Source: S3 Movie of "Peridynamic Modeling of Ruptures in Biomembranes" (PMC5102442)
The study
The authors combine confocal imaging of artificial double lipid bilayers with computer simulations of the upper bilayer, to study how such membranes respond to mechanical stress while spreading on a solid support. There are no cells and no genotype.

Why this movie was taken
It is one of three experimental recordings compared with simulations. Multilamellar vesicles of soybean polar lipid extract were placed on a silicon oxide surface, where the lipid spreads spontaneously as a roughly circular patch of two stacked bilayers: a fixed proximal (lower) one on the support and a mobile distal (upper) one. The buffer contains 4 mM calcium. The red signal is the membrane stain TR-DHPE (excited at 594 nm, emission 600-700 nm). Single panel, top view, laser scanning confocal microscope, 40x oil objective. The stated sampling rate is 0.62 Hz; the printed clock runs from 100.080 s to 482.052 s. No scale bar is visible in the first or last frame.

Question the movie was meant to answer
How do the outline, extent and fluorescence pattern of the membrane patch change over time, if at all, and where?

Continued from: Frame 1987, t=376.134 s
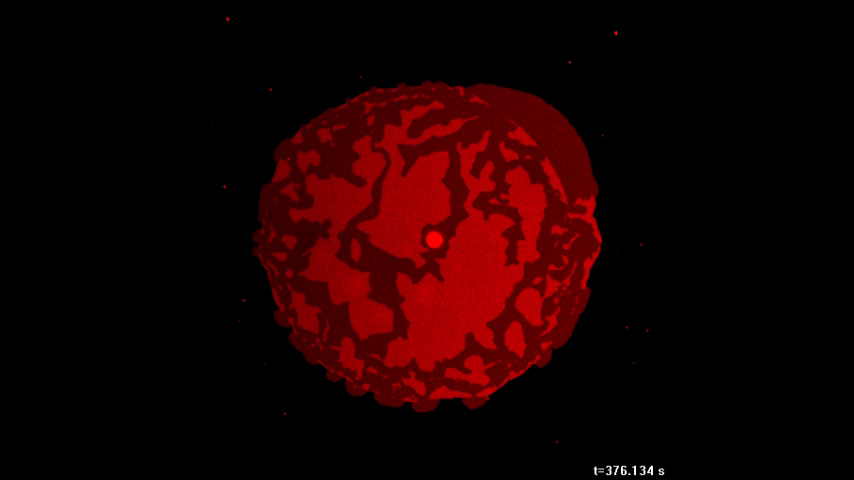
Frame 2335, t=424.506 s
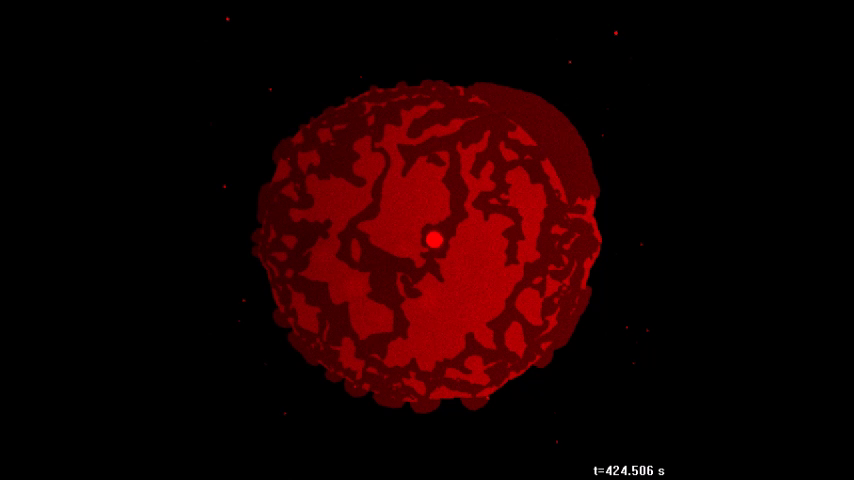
The distal bilayer gives way again, now in the two large central sheets that had held for minutes. By 397.818 s, in a single scan after 396.984 s, a pore has opened in the corner of the larger sheet just below the vesicle, leaving a thin hooked strand along the old edge, and it then scarcely grows. By 415.332 s a second pore has opened at the far upper end of the other sheet, also sparing a narrow strand at the margin.

The remaining tension could therefore still free pins inside these sheets, after about 110 s of quiet. Both tears stop after a short run, so probably only a few slowly yielding pins let go, with too little tension to start an avalanche. The surviving edge strands suggest that the old pore margins are pinned more firmly than the membrane just behind them. A direct link between two such distant failures is not evident; independent weak spots are likelier.

Single bilayer still creeps outward at the bumps and large lobe, about 45% faster in the 15 s after the first pore than before it. Adhesion may thus be what keeps loading these sheets, with lipid freed by the tear passing to the rim.

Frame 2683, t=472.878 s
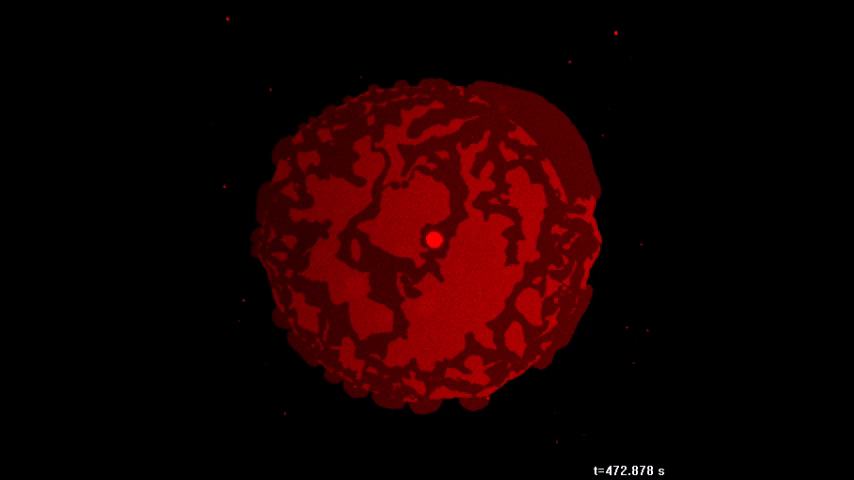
The distal bilayer tears once more, and the break starts from the pore that had opened at the upper end of the central sheet above the vesicle. By 430.344 s that pore has widened and broken through the strand at the sheet's edge; by 431.178 s a curved cut passes the older notch, and by 432.012 s it has run across the sheet's shoulder to the long channel on its far side. This nearly or fully separates the sheet from the arm above it. My note that both tears had stopped was therefore premature for this one, while the pore below the vesicle hardly changes.

The tear then holds for about 40 s. A thin winding strand and a small island survive where the old pore margin stood, again suggesting firmer pinning there. Part of the cut is beaded, as if small pores opened in a row between pins and fused, though their formation is unresolved.

During and just after the tear the patch spreads three to four times faster than before or after, then creeps on at the rim bumps and the large lobe. The area gained is close to the distal area lost, so lipid freed far inside probably reaches the broken rim within seconds. Adhesion may thus still load the sheets weakly, enough for isolated failures but not another avalanche.

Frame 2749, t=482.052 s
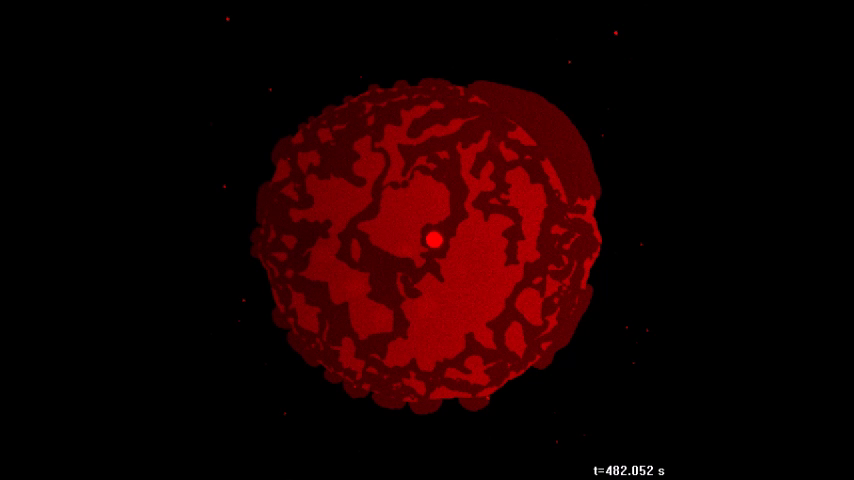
The distal bilayer holds still through these last nine seconds: no new pore opens, none reseals, and the beaded cut across the shoulder of the upper central sheet keeps its scalloped edge and narrow strand. The rim bumps and large lobe show no advance by eye, but the covered area still grows by about 0.2%, the same slow pace as before, so adhesion-driven flow has not stopped.

The recording thus ends with a pinned network rather than a demonstrably relaxed one. Thin necks and pointed islands that line tension should round off still survive, while the rest since the last tear, about 50 s, is shorter than earlier ones that ended in failure. Over the whole movie, fast tearing in bursts gave way to isolated, delayed failures. That probably reflects falling tension as distal area was lost and the rim broke, with slowly yielding pins setting the timing.

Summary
Two stacked soybean-lipid bilayers lie on silicon oxide. Adhesion draws lipid outward, probably with the distal sheet rolling under at the rim, while likely calcium-assisted pins hold that sheet to the proximal one. The patch barely changed from 100.080 to 105.918 s, then tore by 106.752 s into branched pores exposing single bilayer. The first avalanche ended by 110.922 s. After a rest, the rim tore between the lobes by 118.428 s and along the lower flank by 119.262 s, and a third burst ran along the rim from 128.436 to 131.772 s. Smaller failures followed: on the flank opposite the large lobe by 138.444 s, below the large lobe by 144.282 to 145.116 s, along the top by 201.828 to 202.662 s, at one interior corner by 287.730 s, and in the central sheets from 397.818 to 432.012 s. The rim advanced quickly during bursts. Over the movie the covered area grew by about 37% while the distal sheet shrank by about 37%, and their sum stayed within about 1.5%, so distal lipid fed nearly all the spreading and the central vesicle little. Between tears single bilayer crept through the broken rim as bumps. No pore visibly resealed, and islands kept jagged outlines to 482.052 s.

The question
The outline changed from a smooth near-circle with two dim lobes to a scalloped patch about a fifth wider. About half of the added area came in the first avalanche and three quarters by 145.950 s (compare 100.080, 110.922 and 145.950 s); later growth was slow, steady from about 204 s, and mostly at single-bilayer bumps and the large lobe, with brief spurts at late tears (327.762 and 482.052 s). The nearly uniform TR-DHPE signal broke into bright double-bilayer sheets and islands separated by dimmer single bilayer, first inside, then along most of the rim. The movie answers where and when clearly. It answers why only partly: tension and pins are not visible, burst paths fall between frames, and the absence of a scale bar leaves size relative. The clock's 0.834 s step also disagrees with the stated 0.62 Hz, so absolute rates could be off about twofold.

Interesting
Strands at old pore edges survive when the sheet behind them tears (397.818 to 432.012 s). Pore edges may become more strongly pinned with time. The strands are clear; the cause is a moderate guess. Adding a calcium chelator during a rest should let strands and islands round up, and interference imaging could map the gap between bilayers.

Long rests end in sudden local failure, as at 286.896 s after about 84 s of quiet and at 397.818 s after about 110 s. Pins may yield slowly under steady load, as in creep. I am confident of the order and timing, less so of the mechanism. Waiting times across many patches, at varied calcium or temperature, would test it.

Single bilayer emerges as separate rounded bumps, not an even front, and spreading quickens after tears deep inside the patch (287.730, 397.818 and 430.344 to 432.012 s). Each bump may be fed through a narrow rim break by lipid released elsewhere. The shape and the quickening are clear; the feeding route is moderately likely. Faster, higher-resolution imaging of the rim, with stain bleached just behind one bump, would show where its lipid comes from.

